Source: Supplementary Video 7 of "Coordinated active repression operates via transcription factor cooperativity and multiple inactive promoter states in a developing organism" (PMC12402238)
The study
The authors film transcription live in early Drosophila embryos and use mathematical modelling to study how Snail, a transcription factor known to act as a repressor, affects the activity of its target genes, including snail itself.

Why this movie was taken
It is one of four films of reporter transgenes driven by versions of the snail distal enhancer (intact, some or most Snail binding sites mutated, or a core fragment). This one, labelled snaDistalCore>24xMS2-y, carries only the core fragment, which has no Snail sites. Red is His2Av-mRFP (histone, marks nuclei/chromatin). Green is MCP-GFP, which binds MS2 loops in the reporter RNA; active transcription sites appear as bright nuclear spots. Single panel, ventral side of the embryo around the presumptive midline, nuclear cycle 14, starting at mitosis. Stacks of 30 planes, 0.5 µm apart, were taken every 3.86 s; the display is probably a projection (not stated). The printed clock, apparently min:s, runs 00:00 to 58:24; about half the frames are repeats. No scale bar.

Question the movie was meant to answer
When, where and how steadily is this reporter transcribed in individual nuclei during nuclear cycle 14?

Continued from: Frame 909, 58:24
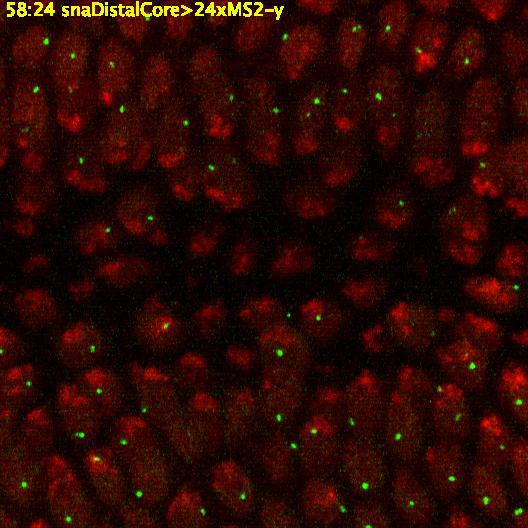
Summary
The snail core enhancer reads activators, probably Dorsal and Twist, in ventral nuclei. MCP-GFP on nascent RNA reports when each locus is transcribed. Mitosis crosses the syncytium as a wave (00:00–01:09), and the reporter is silent on condensed chromosomes. Daughter nuclei round up by 02:03 and re-expand by about 05:00 while the layer contracts, then relaxes. The first lasting spot is clear by about 05:17. Recruitment is gradual and scattered: about a dozen loci at 08:29, forty at 15:49, eighty at 23:09, one hundred (just over 80% of nuclei) at 30:29 and 110 (nearly 90%) at 37:49. This fits a probabilistic activation step followed by repeated polymerase loading. The active fraction then stays roughly level to 52:29, while individual loci pause, dim and recover. Between about 12 and 30 min His2Av consolidates into a narrower, blotchier mass inside nuclei that keep their width. From about 52:45 the tissue closes on the midline, and by 55–56 min the ventral cells visibly fold inward in gastrulation. Midline nuclei sink and dim, but many flank loci still transcribe at 58:24. Sustained output needs no direct Snail binding to this fragment, although Snail could act indirectly.

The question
The movie answers this partly. When: the first lasting spot emerges at 05:00–05:17, half the nuclei are active by about 18–19 min, and a plateau holds from about 34 to 52 min. Where: nuclei fire throughout the field, intermixed with silent neighbours; the lower-right corner was late (15:49, 23:09), and no mesoderm border is seen. How steadily: the population is steady after about 34 min. Most loci, once on, have no gap longer than about a minute, but about 15% lose their spot for more than two minutes and most of these return. Mean spot brightness slips by about 15% between 30 and 50 min together with diffuse MCP-GFP, so lower output cannot be separated from bleaching or depth. After about 53 min, folding moves nuclei out of depth, so midline shutdown cannot be judged. The companion films, one embryo each, show that slow recruitment is particular to the core: at 10:02 about 17% of nuclei are active here, against roughly 50–70% with the intact enhancer or the versions with some or most Snail sites mutated. Losing Snail sites alone therefore does not explain the delay; the core probably lacks activating inputs. In other work, loss of Zelda delays snail activation [PMC10629816], but whether Zelda input is reduced here is a guess.

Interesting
The syncytial layer contracts after mitosis, by nearly a quarter across what becomes the furrow axis but only about 6% along the midline, then reverses at about 03:50–04:10. This could be an elastic cortical rebound or cytoplasmic flow. I am confident of the motion, but not of its cause. Tracking nuclei with labelled myosin and yolk, then inhibiting Rho kinase, would test it.

Some loci pause for minutes. Two adjacent ones at the left fell silent together at about 34:30 and returned together at about 38 min, and one lower-left nucleus shows no lasting spot until about 53 min. A slow promoter state, separate from rapid bursting, could explain this, but the shared timing of neighbours also fits local activator loss or depth. My confidence is moderate. A second-colour MS2/PP7 allele in the same nuclei would separate locus-specific pauses from nucleus-wide activator loss.

About three-quarters of active loci lie in His2Av-poor space (30:29), often toward the nuclear rim, and on the furrow flanks most lie away from the dense, midline-facing clusters (58:24). Rabl polarity may place this insertion there whether or not it is active. I am confident of the pattern, less so of its meaning. Labelling the DNA locus and lamin in 3D would compare active and silent copies.

